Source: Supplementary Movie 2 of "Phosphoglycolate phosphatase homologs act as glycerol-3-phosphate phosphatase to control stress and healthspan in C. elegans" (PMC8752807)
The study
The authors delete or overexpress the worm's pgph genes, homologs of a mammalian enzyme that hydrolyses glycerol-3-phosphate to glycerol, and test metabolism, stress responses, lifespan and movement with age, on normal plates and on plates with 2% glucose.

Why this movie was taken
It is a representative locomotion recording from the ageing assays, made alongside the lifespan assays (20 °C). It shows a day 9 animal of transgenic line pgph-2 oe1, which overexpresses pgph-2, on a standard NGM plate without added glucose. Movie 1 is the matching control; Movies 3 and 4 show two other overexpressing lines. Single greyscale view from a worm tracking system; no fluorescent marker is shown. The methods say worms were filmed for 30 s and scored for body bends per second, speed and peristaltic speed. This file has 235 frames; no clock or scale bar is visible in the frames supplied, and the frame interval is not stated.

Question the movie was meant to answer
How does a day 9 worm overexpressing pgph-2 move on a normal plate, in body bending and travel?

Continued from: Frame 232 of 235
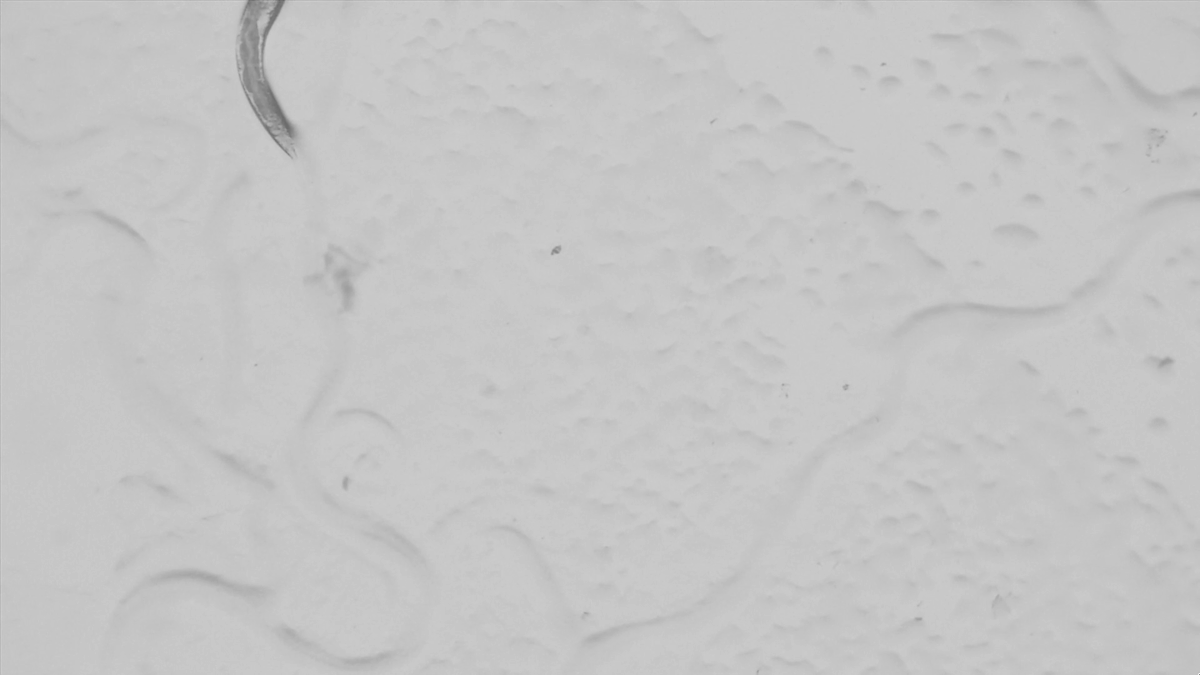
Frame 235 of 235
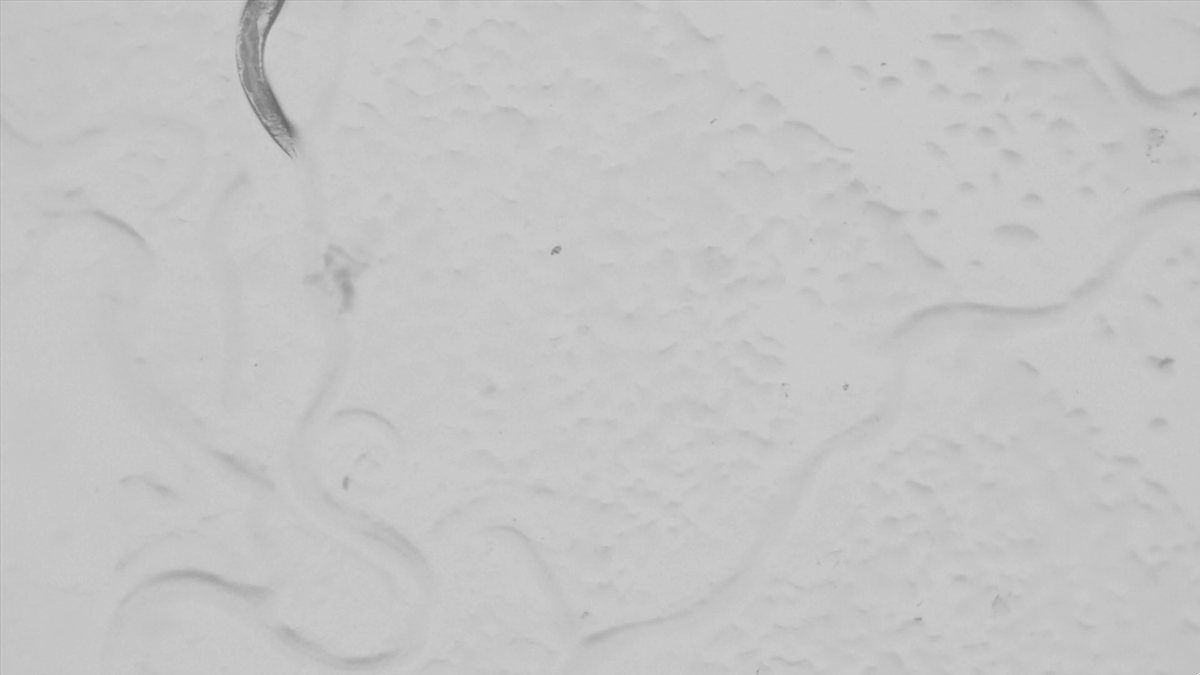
The worm remains paused as the recording ends. Its tail tip and the last visible bend hold the same positions on the agar, with no advance, reversal or straightening. At its earlier crawling pace the tail would have drawn in by only about a hundredth of a body length over so few frames, so this extends the stop seen in the previous note only slightly.

The retained curve is compatible with posterior muscle keeping its tone while the wave is not being passed on, but a body resting in its groove could also hold this shape for so short a time without active contraction. The stillness applies only to the visible rear; the unseen head may still be moving. No backward movement has begun, so the suggestion that the pause precedes a reversal remains untested, and neither fatigue nor a PGPH-2 effect gains support.

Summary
The worm crawls by alternating contraction and relaxation of dorsal and ventral body-wall muscle. In other work, cholinergic and GABAergic motor neurons drive this cycle, and B-type neurons pass each bend tailward by sensing stretch (PMC5780042). By frame 31 the head and tail have each moved about a fifth of a body length along one track, with the bends nearly fixed on the agar. More than half of that comes in a jump just after frame 1, and the body is not redrawn until frame 31, so no rate can be read there. Travel slows to half or less at about frames 43-55, then recovers as the head starts a new bend, which deepens by frame 82. The head leaves view before frame 112.

Four alternating bends run out through the tail, at about frames 108, 142, 165 and 205, so alternation still reaches the posterior body. The third flattens from about frame 105 and slides back over the agar, while the bends on either side stay curved. Travel is fairly steady from 60 to 187, slows after that and stops by about 214. The worm keeps its curve and stays still to 235. The tail advances a little under one body length in total, and no reversal is seen.

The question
The movie answers this partly. The day 9 *pgph-2* overexpressor crawls forward with coordinated, alternating bends along its whole body while that body is visible (frames 31-82), and bends continue through the posterior body afterward. A bend leaves the tail about every 33 frames on average. Travel is intermittent, with one slowing and a final pause of about 20 frames.

Body bends per second and speed cannot be calculated without frame interval and scale, and the head is lost. The control and two other overexpressor movies hold 826 to 963 frames, so this file is probably only about a quarter of a 30 s recording if all share one frame rate. It should not be read as slow travel over 30 s. The control worm in Movie 1 nods its head but advances only about a quarter of a body length in 720 frames, then backs up slightly. This overexpressor therefore travels much farther per frame, but these are single worms on different patches of agar. The same group reports that *pgph-2* overexpression improves locomotion with age on normal plates (PMC10457390); one pair of movies cannot establish that.

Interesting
1. One wave weakens on its own. Its curvature falls by more than half while its neighbours stay bent, and it still reaches the tail. A weak contraction on one side or poor local grip could explain it. Moderate confidence in the pattern, low in the cause. Calcium imaging of dorsal and ventral muscle during crawling would test it.

2. Propulsion varies without losing bend shape. The head flexes while the body slows early on, and the rear keeps its curve during the final pause. This may reflect reduced forward drive or an active stop signal, as RIS gives in other work (PMC6736843), rather than muscle failure. Moderate confidence in the pattern, low in the cause. Calcium imaging of AVB, B-type motor neurons and RIS would test it.

3. Dark material in the track is uncovered as the body moves off it, not seen being released. Parts of the same smear already lie beside the neck in frame 1, and each exposed patch is already dark. Scraped-up bacteria or older debris are therefore likelier than vulval discharge or gut waste from this pass. Moderate confidence. Filming the spot before a worm arrives would settle it.

